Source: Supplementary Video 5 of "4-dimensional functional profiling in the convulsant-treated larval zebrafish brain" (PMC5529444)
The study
The authors image calcium across the brains of living, immobilised zebrafish larvae (4 days post fertilisation in the main experiments) treated with one of four convulsant drugs, mostly by light sheet microscopy, and compare brain regions with those of untreated larvae.

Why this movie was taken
It is an example recording from a multiphoton microscope, made to illustrate imaging of this transgenic line at finer spatial detail than the whole-brain method. The larva is elavl3:GCaMP6s, carrying the calcium sensor GCaMP6s (green, brighter when calcium rises) under a pan-neuronal promoter, and was treated with 1 mM 4-aminopyridine (4AP), a potassium channel blocker. Single panel, 512 by 512 pixels, 100 frames. The printed clock runs from 0.0 to 207.9 s, so frames are about 2.1 s apart. The region filmed, the orientation, the time since drug addition and the scale are not stated.

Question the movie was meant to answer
What level of detail can be seen in the GCaMP6s signal with multiphoton imaging, where does the signal lie, and does it change over the recording?

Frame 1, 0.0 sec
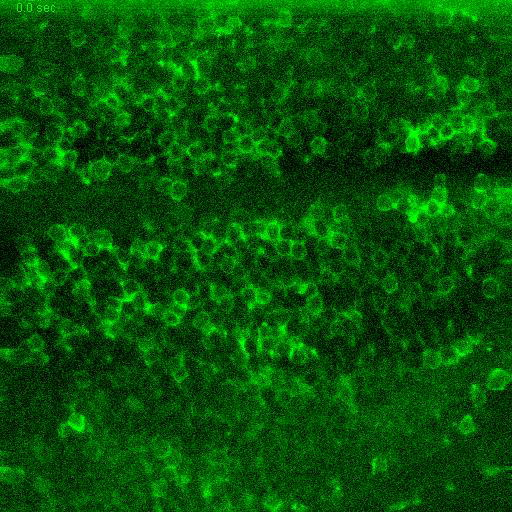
These are neurons in the brain of a living larval zebrafish, packed as cell bodies beside neuropil, the felt of axons and dendrites where most synapses lie. When a neuron fires, voltage-gated channels admit calcium, and potassium channels then repolarise the membrane and end the spike. 4AP blocks some of those potassium channels, so in other preparations spikes broaden, terminals release more transmitter and circuits tip into synchronous discharge. GCaMP6s reports the resulting calcium, but its slow decay and the roughly 2 s between frames merge individual spikes into slower rises.

The sensor fills the cytoplasm and is largely kept out of the nucleus, so many neurons appear as thin bright rims around dim centres, resolved one by one. Somata cluster in bands on either side of a cell-poor strip, which narrows into a dark gap at one end; this may be the midline or a ventricle, but the region is not stated. Fainter, diffuse signal with scattered somata farther out is probably neuropil, with some out-of-focus cells.

The drug is already present, and hundreds of rims are bright. One frame cannot say whether this is raised calcium during a discharge, high sensor expression or tight packing, so it is a reference state of unknown activity, not a drug-free baseline.

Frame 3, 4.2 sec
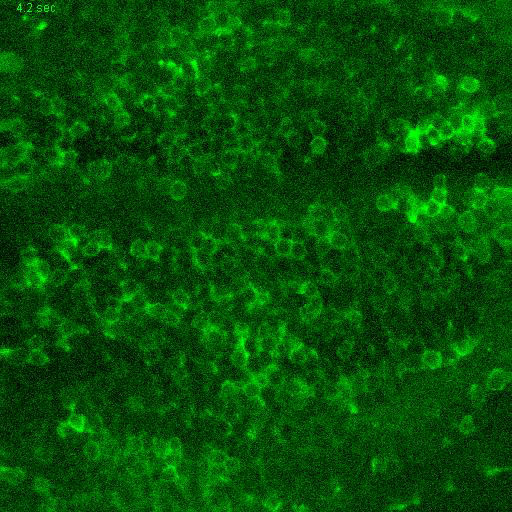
Many neurons probably begin to lose calcium together here, as if the recording opened during a shared discharge. Rims in the bands on both sides of the cell-poor strip dim in place; the fall is slight by 2.1 s and clear at 4.2 s. The cells do not move sideways, and their outlines fade where they stand, which suits GCaMP6s decay after the firing has stopped better than a shift of the brain.

Neurons do not all follow the same course. The clusters flanking the gap dim only a little, so calcium there may be staying up longer, while ring-shaped cells beside them and a group at the outer edge of the band emerge. These could be neurons recruited later, although a small change of depth could also reveal them.

Without frames from before the recording, the start of any discharge is not seen, so the shared rise is inferred from the shared fall. If that is right, the first frame shows the network in an active state, not at rest.

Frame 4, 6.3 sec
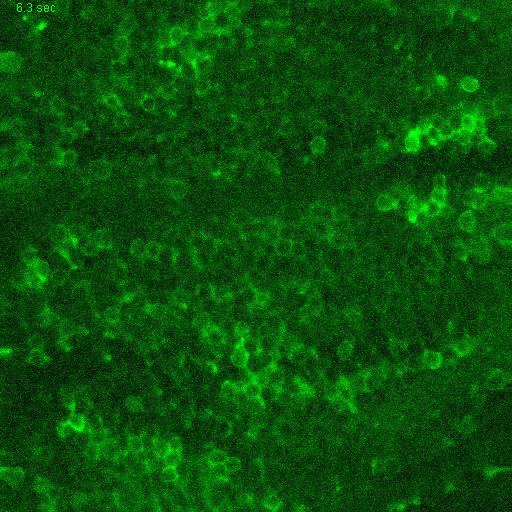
Calcium most likely keeps falling across the soma bands, faster there than beside the gap. Between 4.2 and 6.3 s the adjoining pair near the cell-poor strip and the ring-shaped cells farther along the same band keep their positions and fade, as they would if firing had stopped and calcium were being pumped out. The clusters flanking the gap lose less, so their neurons either fired longer or clear calcium more slowly.

Dark nuclei and spaces between cells seem to fill with haze at the same time. That does not show that the cells leave the focal plane, because the frames are adjusted to one average brightness, which lightens the gaps whenever many cells dim.

New outlines sharpen in the outer tissue on both sides. Some could be neurons whose calcium rises later than that of the bands, and some may stand out only because their neighbours fade; a slight tilt cannot be excluded for those.

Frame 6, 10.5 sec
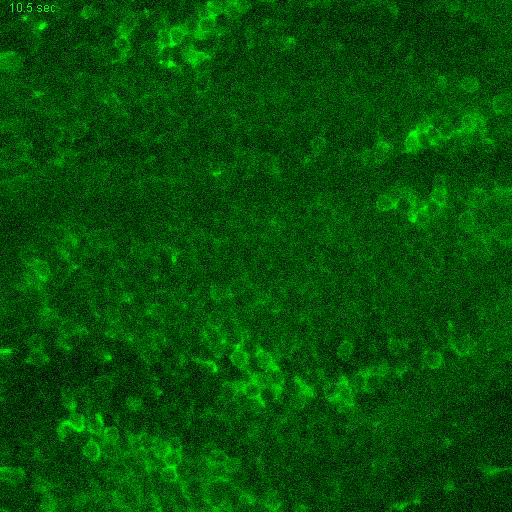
The shared activity in the soma bands has almost died away by 10.5 s, leaving resting neurons that hardly stand out from the surrounding tissue. The rims thin out at 8.4 s and are mostly lost two seconds later without moving sideways. The fall follows a time constant of roughly 4 s, a reasonable pace for GCaMP6s after prolonged firing.

Nearly nine in ten of the small structures visible in the bands now were already present in the first frames among the brighter cells. This is strong evidence that the sampled plane has stayed close to where it was and that the missing neurons have dimmed rather than left. The even grey between the survivors is therefore dim somata as well as neuropil.

The clusters flanking the gap now lose rims too, later than the bands. A round soma sharpens beside the outer cluster at the end away from the gap, and the central outer cluster stays bright. These cells either have calcium on another schedule or express more sensor; a small drift in depth may add to individual changes.

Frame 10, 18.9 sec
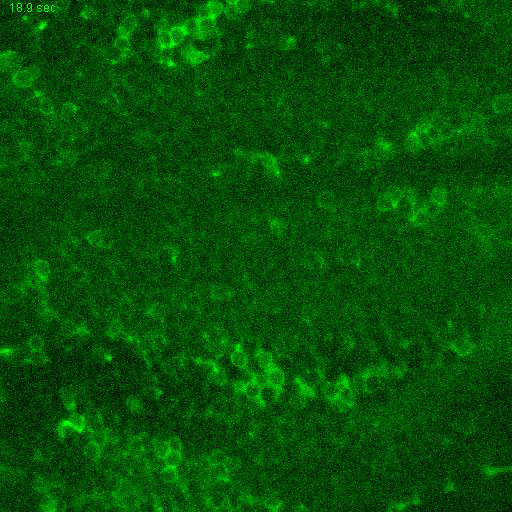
The network is now fairly quiet, and the last neurons of the opening activity fade while a few others become visible. The clusters flanking the gap lose their rims frame by frame, and the round soma beside the outer cluster, sharp at 10.5 s, is nearly gone by 18.9 s. Most small structures in the bands persist from one frame to the next, so the sampled plane is not stepping through whole layers of cells.

The central outer cluster keeps its dark nuclei and bright rims, with little sign of a transient. Its steady signal could mean strong sensor expression or maintained calcium, which this recording cannot separate. Ring-shaped neurons at the tissue edge away from the gap come into view over the same seconds, so activity or a slow drift in depth is still changing single cells.

A curved, filled body brightens gradually within the cell-poor strip from about 12.6 s. It may be a neuron with a process whose calcium is rising; slow entry into the section could look the same.

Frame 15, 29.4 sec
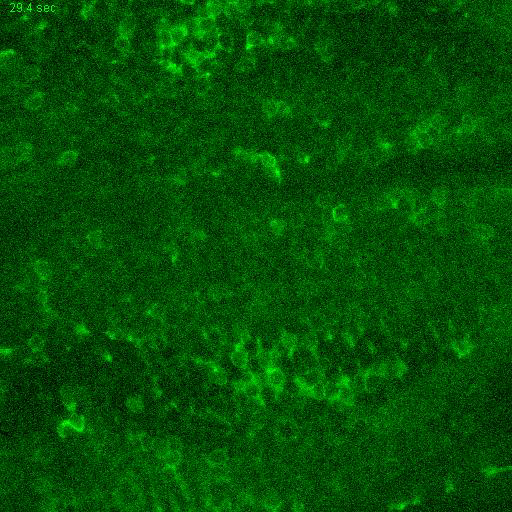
Individual neurons change here while the network as a whole stays quiet. Near the gap end of the cell-poor strip, a faint ring-shaped neuron dims while another emerges beside it at about 25 s and becomes a crisp, bright rim by 29.4 s. Its brightening over several frames suits a neuron that starts to fire repeatedly and accumulates calcium; entry into the section is less likely, because almost all the small structures around it stay in place.

The curved body continues to brighten until about 27 s and now shows a dimmer interior inside a brighter edge, consistent with a nucleus in an elongated soma with a process. Its process also strengthens, so rising calcium throughout the cell is plausible. Paired somata appear on the other side of it over the same frames, and the clusters flanking the gap lose more rims.

Beyond the central outer cluster, somata at the tissue edge fade and leave roughly parallel streaks, probably neurite bundles running from the cell bodies into neuropil.

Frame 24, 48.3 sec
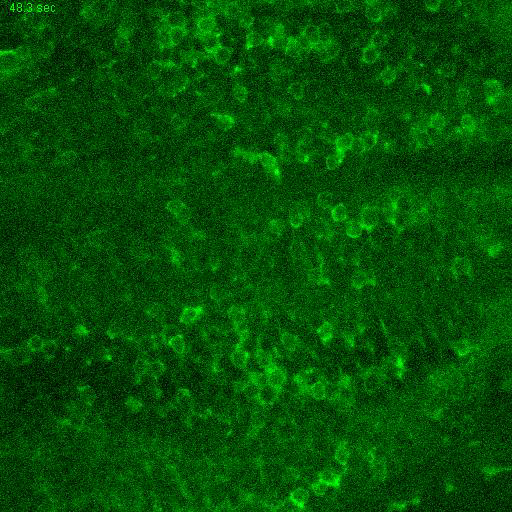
Many neurons most likely fire together here, in a synchronous calcium rise. The tissue changes little until 46.2 s: the paired cell bodies in the outer tissue away from the gap fade, and a few faint rings appear beside the cell-poor strip. By 48.3 s, within a single frame, dozens of rims brighten along both sides of the strip, around the outer clusters and in a chain at the outer tissue edge.

The curved body, the two small spots beside it and the ring-shaped neuron near the gap all keep their places and outlines. Nearly every small structure seen in the bands just before is still there, with no sideways shift, so new cells have lit up in a plane that has hardly moved.

With repolarisation slowed by 4AP, recurrent excitation could recruit scattered neurons this quickly. The rise is selective: the clusters that flanked the gap so brightly at the start are mostly not included, and the rims in the far-edge cluster beyond the central outer cluster become less distinct. This looks like a different ensemble from the one bright in the opening frames, although what selects it is not visible.

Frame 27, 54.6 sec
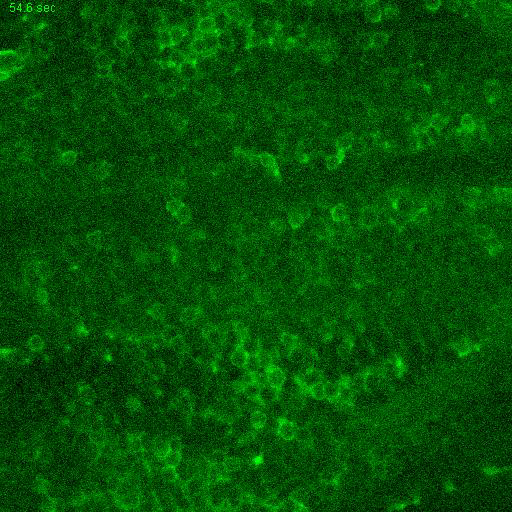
The shared calcium rise peaks at about 50.4 s and then decays, while a few neurons outside the bands fire late. Rims beside the cell-poor strip brighten a little further after 48.3 s, then fade together and in place, most of their added contrast being lost by 54.6 to 56.7 s. A time constant of roughly 5 to 6 s suits GCaMP6s after a short burst of spikes, and the curved body and several central-cluster rings persist through it. This is what the end of a synchronous discharge should look like.

Other cells peak after the bands. Just outside the central outer cluster, one soma goes from a faint outline at 50.4 s to a crisp ring by 52.5 s and is strongest at 54.6 s, and a second ring appears beside it by 54.6 s. A compact spot near them brightens from 50.4 s and is strongest at 52.5 to 54.6 s. The far-edge cluster also regains its rims over these frames.

Such delays of several seconds could reflect recruitment through slower pathways, or local activity that outlasts the main event. A small drift may alter individual outlines, but it is not needed to explain the fade.

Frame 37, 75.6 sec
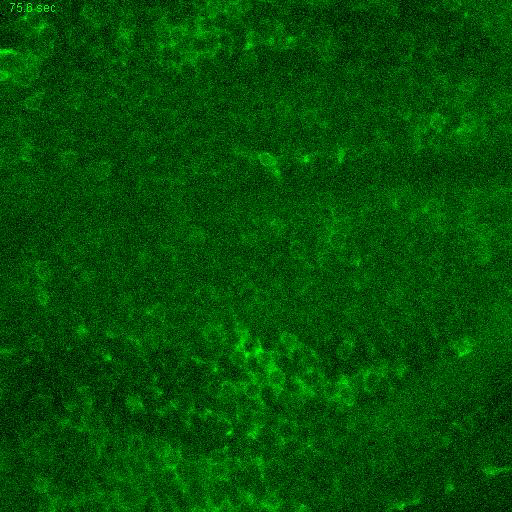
The discharge finishes decaying, and the bands return to quiet by about 60 s with no new shared event. The adjoining pair beside the cell-poor strip fades in place by 58.8 s, and the ring-shaped neuron near its gap end falls to a faint outline, as expected when calcium is cleared after firing. The first of the late rings outside the central outer cluster is also faint by about 60 s.

The ring next to it follows another course: it stays sharp until about 65 s, then shrinks to a patch as a beaded row, perhaps a neurite or cut edges of somata, becomes distinct nearby. The compact spot halves in about 6 s, rose over only two frames and faded without moving, so it is a good candidate for a transient in a single neuron or process.

The curved body's process dims while its dark centre, probably the nucleus, becomes clearer. Part of this could be calcium falling after the discharge; a slow drift in depth would also cut the cell at another level, and faint new rings by 69.3 s may enter in the same way.

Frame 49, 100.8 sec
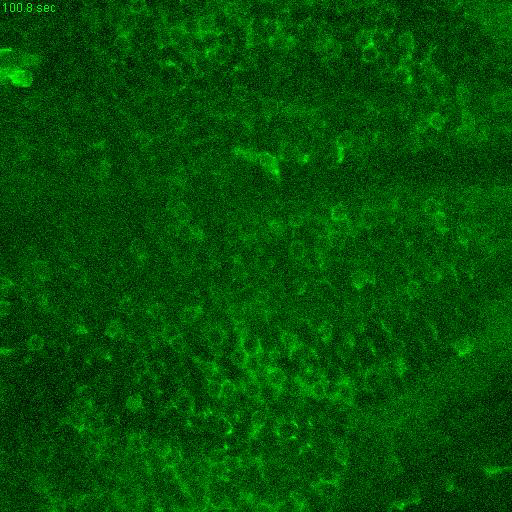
Individual neurons most likely raise and lower their calcium in an almost steady plane, before a broader group lights up at the end. The curved body, the two spots beside it and the central outer cluster hold their places. A ring-shaped neuron in tissue beside the gap is bright at 77.7 to 79.8 s, dimmer at 84 to 88 s, then bright again by 96.6 s; that suits repeated calcium rises better than one-way focus. On the other side of the gap, neighbouring cells that lit in the 48 s event flash again at 77.7 s and fade within about 6 s.

Others differ in timing: an edge soma becomes very bright within one frame at 77.7 s and stays bright, another appears abruptly at 86.1 s, peaks at 88.2 s and fades over several seconds, and a row near the curved body appears around 92 to 97 s.

From 98.7 to 100.8 s many more rims become visible on both sides of the strip, a weaker event than that at 48 s but consistent with 4AP-enhanced excitation recruiting scattered cells. Neuropil changes little, and some cells give way to neighbours, so a small depth shift could contribute.

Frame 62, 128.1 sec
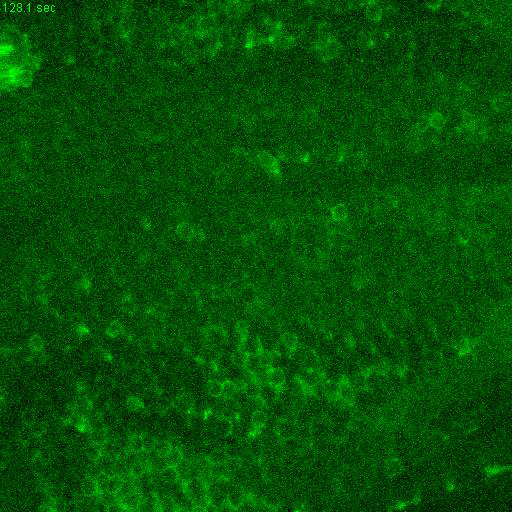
The broad brightening at 100.8 s is over within about 4 s. Many rims near the gap and beside the cell-poor strip are gone by 105 s, a pace that suits GCaMP6s decay after a brief shared discharge. The central outer cluster stays visible, so the loss is selective.

Some neurons then fade and return in place. A ring-shaped soma at the outer edge away from the gap nearly vanishes by 109 to 113 s and reappears by 120 to 124 s, and the ring across the strip from the curved body is crisp again by 128.1 s. Repeated calcium rises in 4AP-excited cells could do this. However, another soma near the first goes from ring to spot and back, and the curved body's process fades and faintly returns, so the tissue probably also drifted in depth and partly recovered.

The bright edge cluster away from the gap widens gradually from about 109 s and stays large, either as neighbouring cells activate or as more of it enters the section.

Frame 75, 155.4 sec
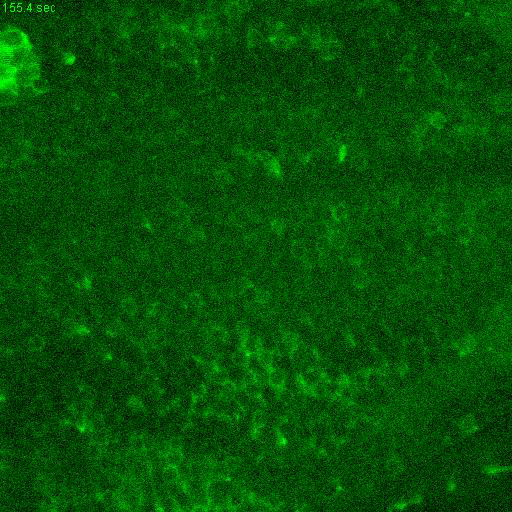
Neurons change on separate schedules here, and none of the sampled moments shows a field-wide discharge like the brief candidate at 100.8 s; any 4AP-driven firing in this plane looks local. The ring-shaped neuron across the strip from the curved body stays crisp until about 136 s, then fades in place to a faint outline by 147 s, while an elongated body beside the curved one brightens from about 147 s, peaks near 151 s and is still bright at 155.4 s. Because the curved body holds steady between them, opposite calcium changes in the two cells are plausible, though a slight tilt could do the same.

Central outer cluster rims are sharp at 132 s, soften by about 143 to 151 s and partly recover, with a new bright spot at the cluster's outer side. Some outlines differ on return, so depth drift probably contributes.

The edge cluster away from the gap stays bright, expands and shows more dark-centred cells. That suits more somata entering the section, perhaps with strong expression or sustained calcium, better than a brief transient.

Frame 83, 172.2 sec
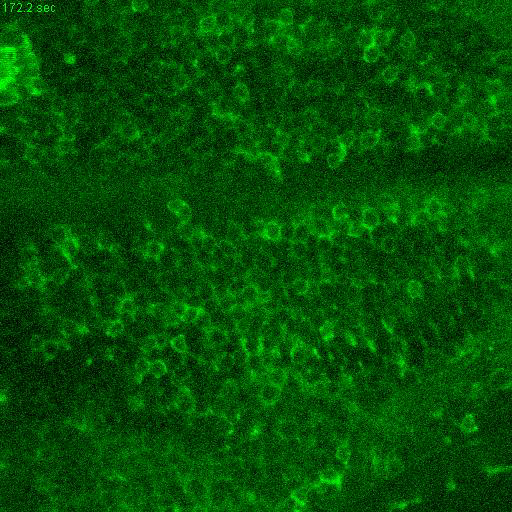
Neurons across the field light up together at the end of this interval, the broadest abrupt rise since that at 48 s and a strong candidate for a 4AP-driven synchronous discharge. Until 165.9 s the tissue is quiet. Scattered neurons then lead: a round soma farther out in the band across the strip appears at 168.0 s and fills brightly by 170.1 s, while the ring across the strip from the curved body strengthens. By 172.2 s rims line both sides of the strip. In a recurrent network with slowed repolarisation, a few early cells could recruit the rest within seconds.

The curved body, the spot beside it, the elongated body and the ring all stay sharp and in place. About 95% of the small structures in the bands just before remain, with no sideways shift, so the new cells have brightened around fixed landmarks. Nuclei and spaces look darker mainly because the frames are adjusted to one average brightness.

The clusters at the gap have barely begun to join, and rims in the far-edge cluster beyond the central outer cluster are indistinct. Recruitment is therefore uneven; a slight tilt could contribute in that outer cluster.

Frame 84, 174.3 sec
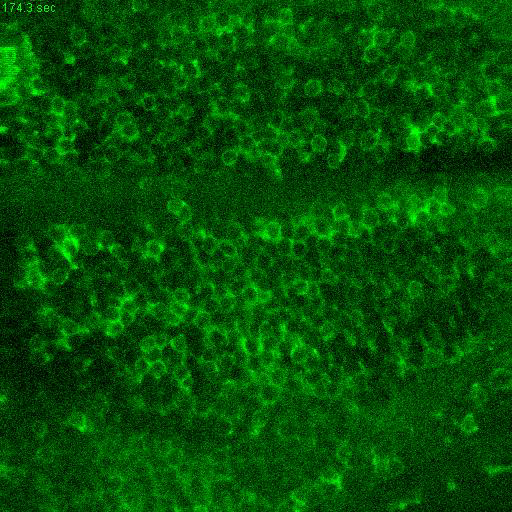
The discharge continues to recruit neurons, and the clusters beside the gap join about one frame after the bands. Rims along both sides of the cell-poor strip strengthen in the positions they took at 172.2 s, more appear between them, and the groups flanking the gap resolve into bright adjoining rims. A recruitment that spreads over some 2 to 4 s suits recurrent excitation passing through a network whose neurons repolarise slowly under 4AP. Other work finds frequent low-amplitude transients in 4AP-treated larvae, described as hyperexcitability rather than seizure (PMC6424556), so the word seizure is not established here.

The curved body's tip, the spots beside it and the ring across the strip are still in place, and 94% of the band structures from before the discharge remain. The body's process is hard to separate among its newly lit neighbours, which leaves a small displacement possible but not a change of layer.

The round soma that led at 170.1 s is already dimming, as expected if it fired first. The central outer cluster brightens only modestly, so the response remains selective.

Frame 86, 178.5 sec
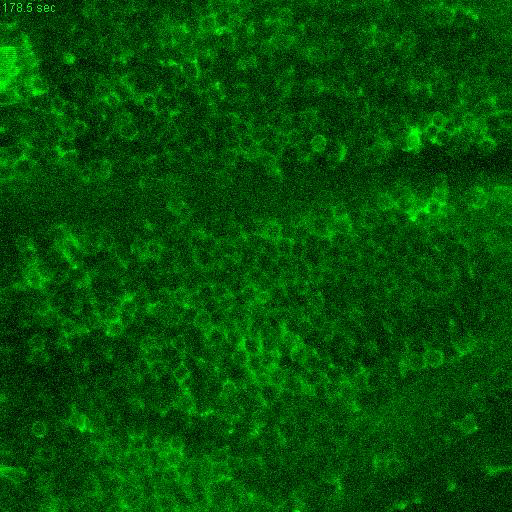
Many neurons lose signal together here, which fits calcium falling after a brief shared discharge. The ring across the strip from the curved body, the joined pair away from the gap and many rims along both sides of the strip fade in place to faint outlines, mostly between 176.4 and 178.5 s. A rise over about 4 s followed by a slower fall is the shape expected of GCaMP6s, which takes up calcium quickly and releases it slowly.

The tissue has not shifted sideways, and nine in ten of the structures present before the discharge are still visible. The nuclei and spaces that lighten again do so because the average brightness of the frames is held constant as the cells dim.

Other cells brighten against this trend. Complete rings sharpen at the outer edge beyond the streaks and in the outer tissue away from the gap, and the far-edge cluster beyond the central outer cluster begins to regain its rims. These may be neurons recruited late, or cells brought in by a slight tilt. The clusters beside the gap keep their brightest cells, so calcium there falls more slowly or the sensor is more abundant.

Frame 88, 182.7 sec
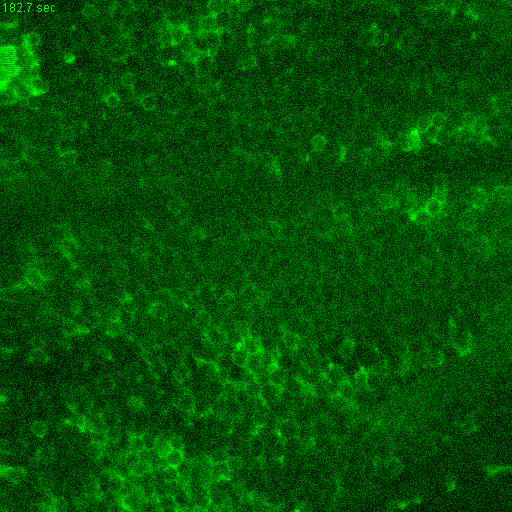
Calcium in the soma bands returns toward rest, while neurons farther out reach their peak late. Along both sides of the cell-poor strip, rims weaken at 180.6 s and are mostly lost by 182.7 s, about 10 s after the bands lit. The cells fade where they stand; the curved body's tip, the spots and the elongated body beside it remain, and about four in five of the structures seen before the discharge are still present.

The far-edge cluster beyond the central outer cluster runs in the opposite direction. Its dark-centred neurons sharpen steadily from 174 s and are clearest at 182.7 s, and a group at the opposite tissue edge is also distinct. A similar delay followed the 48 s event, so these cells may be recruited several seconds after the bands, through a longer pathway or on release from inhibition. A repeatable tilt of the tissue could produce the same exchange, and this movie cannot settle which.

Beside the gap several rings stay bright while their neighbours weaken, so clearance of calcium, duration of firing or sensor level differs among neighbouring neurons.

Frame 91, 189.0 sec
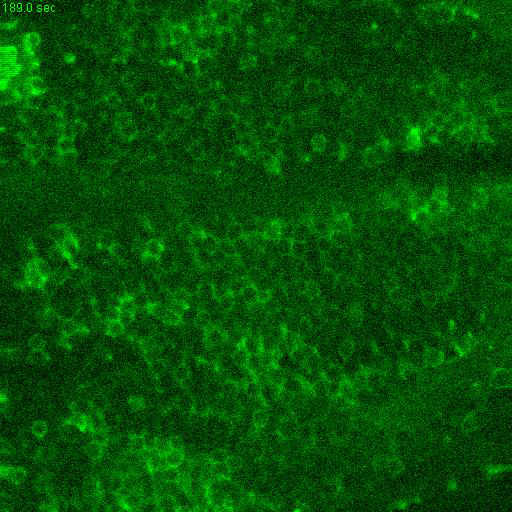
A second discharge begins within one 2.1 s step, about 17 s after the one that began at 172.2 s. Until 186.9 s the bands beside the cell-poor strip are quiet, with a few remnants weakening. By 189.0 s dozens of rims stand out on both sides of the strip, including a large ring in the band and an elongated, tailed cell toward the end away from the gap. The tailed cell and many of its neighbours were also bright at 174 s and in the opening frames, so much of the same ensemble is firing again.

Almost every structure visible in the bands during the quiet spell stays in place as the new rims appear, and the tissue does not move sideways. That favours calcium rising in resting neurons over a jump of the tissue. Return of the same cells from the quiet background also suggests that they were present but dim between events.

Rims in the far-edge cluster beyond the central outer cluster weaken slightly as the bands brighten, as at 172.2 s. Reciprocal activity or a slight tilt could cause that; neither is reported directly here.

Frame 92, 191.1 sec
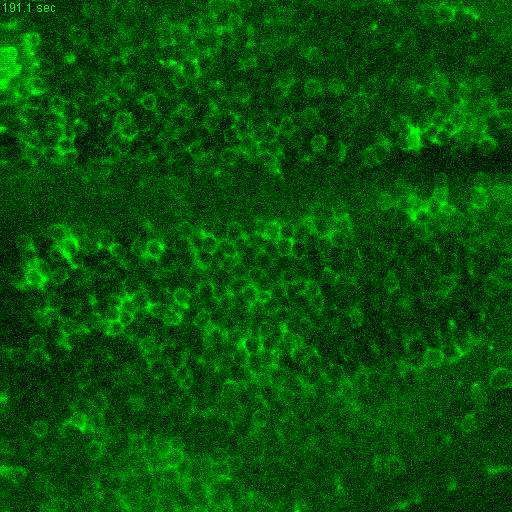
The second discharge spreads and strengthens. Neurons that were faint outlines at 189.0 s become strong rims in the same positions along both sides of the cell-poor strip, and others light between them. The tailed cell and the clusters flanking the gap also brighten, so the same groups that took part at 174 s are recruited again over about two frames.

The structures seen between discharges are still in place and the tissue does not move sideways, so the rise is best read as calcium entering the cells during repeated firing. 4AP would favour this by slowing repolarisation and increasing transmitter release, although no untreated larva was filmed in this way, and the recording cannot attribute the event to the drug.

The gap and the spaces between cells darken as the rims brighten. This follows from the fixed average brightness of the frames and is not evidence of a change in depth. The outer neuropil shows no clear rise for the same reason: a modest, diffuse increase there would be hidden, so circuit-wide participation can be neither claimed nor excluded.

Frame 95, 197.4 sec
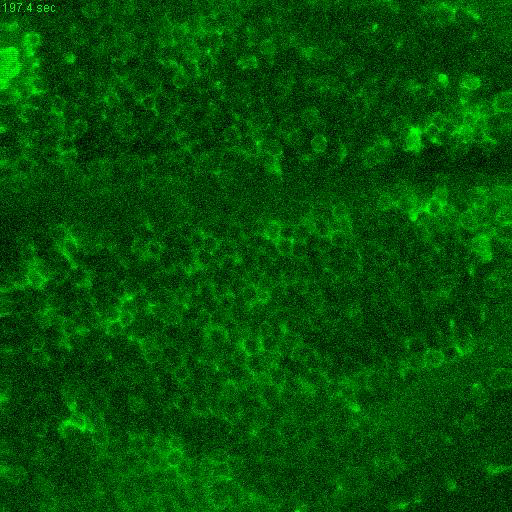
The second discharge peaks at 193.2 s and then decays in place, while one group beside the gap fires later. Rims along both sides of the cell-poor strip are strongest at 193.2 s, soften by 195.3 s and are much weaker by 197.4 s. The tailed cell dims but keeps its elongated shape and tail, as falling calcium in a fixed cell would appear.

Near the gap, a filled body and round somata light up at 195.3 to 197.4 s, against the general fall. The filled body lies where a cell also flashed at 48 s and again at 77.7 s and faded each time. A neuron that brightens repeatedly in one place is much more likely to be firing again than entering the section, so a small group here is probably recruited 2 to 4 s after the peak in the bands.

The sequence repeats that of 172 to 178 s about 17 s later, with many of the same cells. Recurrent discharges of a shared ensemble are the simplest reading. Slow drift may still alter individual outlines, such as the ring that becomes clearer near the strip's margin.

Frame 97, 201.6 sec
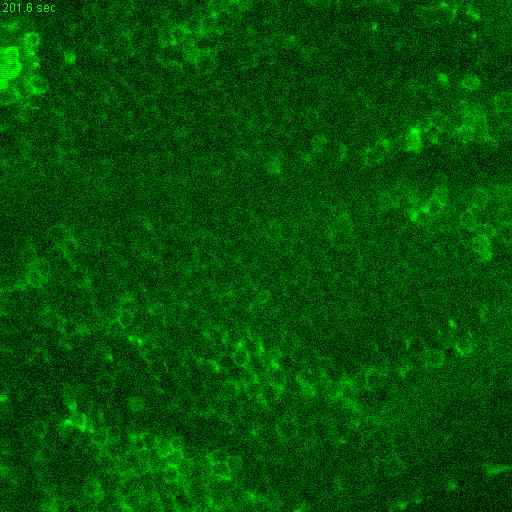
The soma bands fall quiet again as calcium is cleared, repeating the course of 178 to 183 s. Neurons along both sides of the cell-poor strip are weaker at 199.5 s and mostly lost by 201.6 s, about 8 s after their peak. Nearly nine in ten of the structures visible between the two discharges can still be found, so the bands have dimmed in the sampled plane and have not slid out of it.

Over the same steps, dark-centred neurons sharpen again in the far-edge cluster beyond the central outer cluster. They were least distinct near 197 s and regain their rims as the bands fade, the same delayed order as after the previous event. Late recruitment of a connected group could explain this, and so could a small tilt that recurs with each discharge.

The filled body by the gap is fading slowly but remains bright while the rims around it weaken, since it lit later. Cells that appear within one or two frames and disappear over 6 to 10 s follow the fast rise and slow decay of GCaMP6s, which makes a twitch followed by relaxation unnecessary as an explanation.

